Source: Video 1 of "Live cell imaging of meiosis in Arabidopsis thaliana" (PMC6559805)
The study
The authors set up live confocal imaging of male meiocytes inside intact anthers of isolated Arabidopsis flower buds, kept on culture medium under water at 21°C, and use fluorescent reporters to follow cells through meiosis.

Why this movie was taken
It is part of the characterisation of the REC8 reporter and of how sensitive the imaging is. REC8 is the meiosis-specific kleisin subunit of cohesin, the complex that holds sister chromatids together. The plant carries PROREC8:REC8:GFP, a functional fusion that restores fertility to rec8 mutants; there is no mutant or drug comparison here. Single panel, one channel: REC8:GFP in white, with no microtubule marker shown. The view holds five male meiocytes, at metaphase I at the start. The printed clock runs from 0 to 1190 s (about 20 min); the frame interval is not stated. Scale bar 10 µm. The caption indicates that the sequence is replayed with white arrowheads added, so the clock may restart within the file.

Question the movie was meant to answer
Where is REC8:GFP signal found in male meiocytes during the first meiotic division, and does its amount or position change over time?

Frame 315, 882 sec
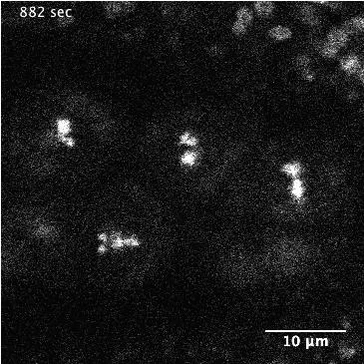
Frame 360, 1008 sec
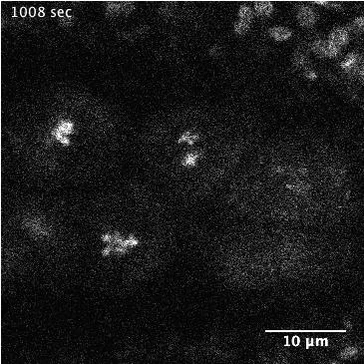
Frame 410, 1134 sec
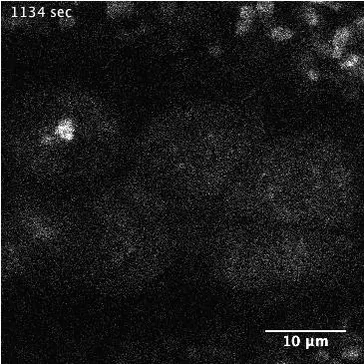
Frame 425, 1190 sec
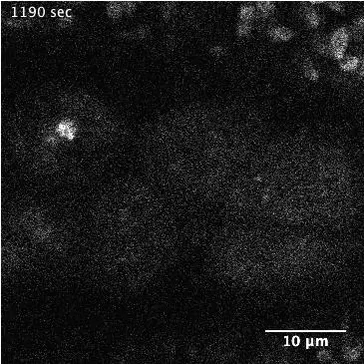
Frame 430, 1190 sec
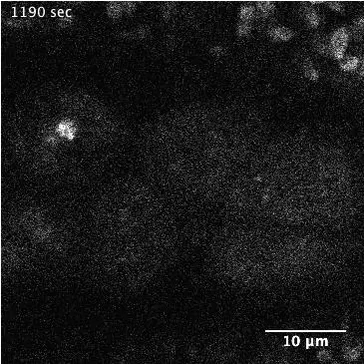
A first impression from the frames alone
Cleavage order follows cell position across the anther, with near-equal steps and then a stall. Frames: chromosomal REC8:GFP begins to fall at about 938 s in the right-hand meiocyte, 980 s in the central one and 1022 s in the lower-left one. After about 15 min with no cell firing, three neighbours fire within about 84 s, in spatial order. The upper-left cell keeps its mass at 1190 s, and the edge cell keeps a local blur rather than uniform haze, so it has probably not fired either. Inference: a timing gradient or relayed cue across the locule, for example through a shared earlier cell-cycle history or residual cytoplasmic links, could order the cells. Independent checkpoint timing in so few cells could give this order by chance. The long gap before the upper-left cell argues against a simple constant-speed wave.

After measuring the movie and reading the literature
Neighbouring plant germ cells divide seconds apart
In one living Arabidopsis anther, three of five germ cells let go of their chromosomes about 35 seconds apart from right to left while a fourth held on; so few cells cannot prove a gradient, and a small timing gradient along the pollen sac is already in print.

As meiocytes enter anaphase I, separase cuts REC8 on chromosome arms and the GFP piece spreads into the cytoplasm (established knowledge). The first reader asked whether neighbours do this in spatial order. The test that would settle it, onset against position in many whole locules with known orientation, cannot be run on these files; what follows rests on one anther.

The order is real. Three of five cells fired: half-loss at 971 s (right), 1006 s (centre) and 1041 s (lower-left). Cytoplasmic GFP rises in the same three cells while background stays flat, so the fades are release of the protein, not focus. Steps are about 35 s at half-loss but 21 and 33 s at the 90% level, so 'near-equal' is not firm at 14 s sampling. The upper-left cell dims by 20-25% without a cytoplasmic step and had not fired by 1190 s. The edge cell cannot be timed. A sixth profile, lower right, is hazy from the start, and had either fired earlier or is cut off its plate.

Its meaning is weak. Any order of three non-collinear cells fits some direction, half the orders of four do, and 28 of 60 sequences pass as a relay. A constant-speed wave fails for the upper-left cell, predicted near 1057 s.

Two of four other movies show a lag at one end. In Video 2 the three leftmost of ten cells break down their envelopes last (p=0.003), and the leftmost two of six lose REC8 last (p=0.03); in Video 3 four intact nuclei of 14 lie towards one end (p=0.004). Against a smooth gradient, seven of ten Video 2 cells share one 5 min bin, and one Video 3 nucleus is out of order. Breakdown was scored by eye, unblinded, on an axis chosen after looking. Since the lag is there at breakdown, a relay at anaphase is disfavoured, though not excluded. In six of six Video 2 cells breakdown to REC8 loss took 25 min at 5 min sampling, but only two of these carry the ordering.

The source's Fig 2B, Figs 6 and 7, reporting form and searched text do not discuss position. The gradient is in print: PMC7012603 reports chromosome segregation at the anther tip about 4 min behind the base. I cannot tell tip from base in Video 1.

Verdict: observation confirmed in one anther; a gradient is plausible (about 50%), chance nearly as likely (about 40%), a relay unsupported, and the gradient already known.

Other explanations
1) Chance order of independently timed cells in Video 1, about 40%. For: some straight-line direction fits 6 of 6 orders of three cells, 12 of 24 of four, 15 of 60 first-three sequences of five; the stalled upper-left cell fits scatter. Against: end-of-field lag in Videos 2 and 3 and the published gradient, neither of which is Video 1.
2) Cue relayed between touching cells at anaphase, about 5-8%. For: the three firing cells are 14-15 µm apart in sequence. Against: 28 of 60 first-three orders pass as a relay by chance (contacts judged by eye); the upper-left cell is as near the centre cell as the lower-left one (14.4 against 14.3 µm) and does not fire; in Video 2 the late cells are late already at breakdown. No ablation or channel test exists here, so it is disfavoured, not excluded.
3) Focus drift, bleaching or splicing, under 2%. Against: matched cytoplasmic rises in 3 of 3 fired cells, flat background, unfired neighbour in the same frames. Slow drift does exist.
4) Late chromosome alignment holding the upper-left cell: compatible with rival 1, untestable (no tubulin channel, one plane).

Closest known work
Nearest, opened in passages: PMC7012603 (Valuchova et al. 2020, eLife): light-sheet imaging of whole Arabidopsis anther lobes at 30 s steps; 'a temporal gradient in the onset of chromosome segregation across the loculus', tip about 4 min behind base. Same: species, cell type, event, minute scale. Differs: chromatin marker, whole lobe. Left as new here: only individual REC8-loss times for 3 cells and one unfired neighbour, and an unproved link to breakdown order.
PMC4203904, opened in passages: all-or-none S-phase labelling of meiocytes in a chamber, ascribed to synchrony from pre-meiotic S phase; no spatial order.
PMC8138938, abstract only: over 100 channels link tobacco meiocytes at the start of meiosis; makes coupling possible, says nothing of anaphase.

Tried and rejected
Constant-speed wave: against it, upper-left cell predicted at about 1057 s and unfired at 1190 s. Contact relay: not distinguishable from chance in five cells. Focus or bleaching as cause of the three fades: rejected by cytoplasmic rises. Upper-left dimming as slow cleavage: not supported, no cytoplasmic step. Replay as a second replicate: rejected, same sequence. Video 2 cells c, d, g and h left out of the REC8-loss test because their signal is weak or flickers with focus. tam movies viewed, not scored.

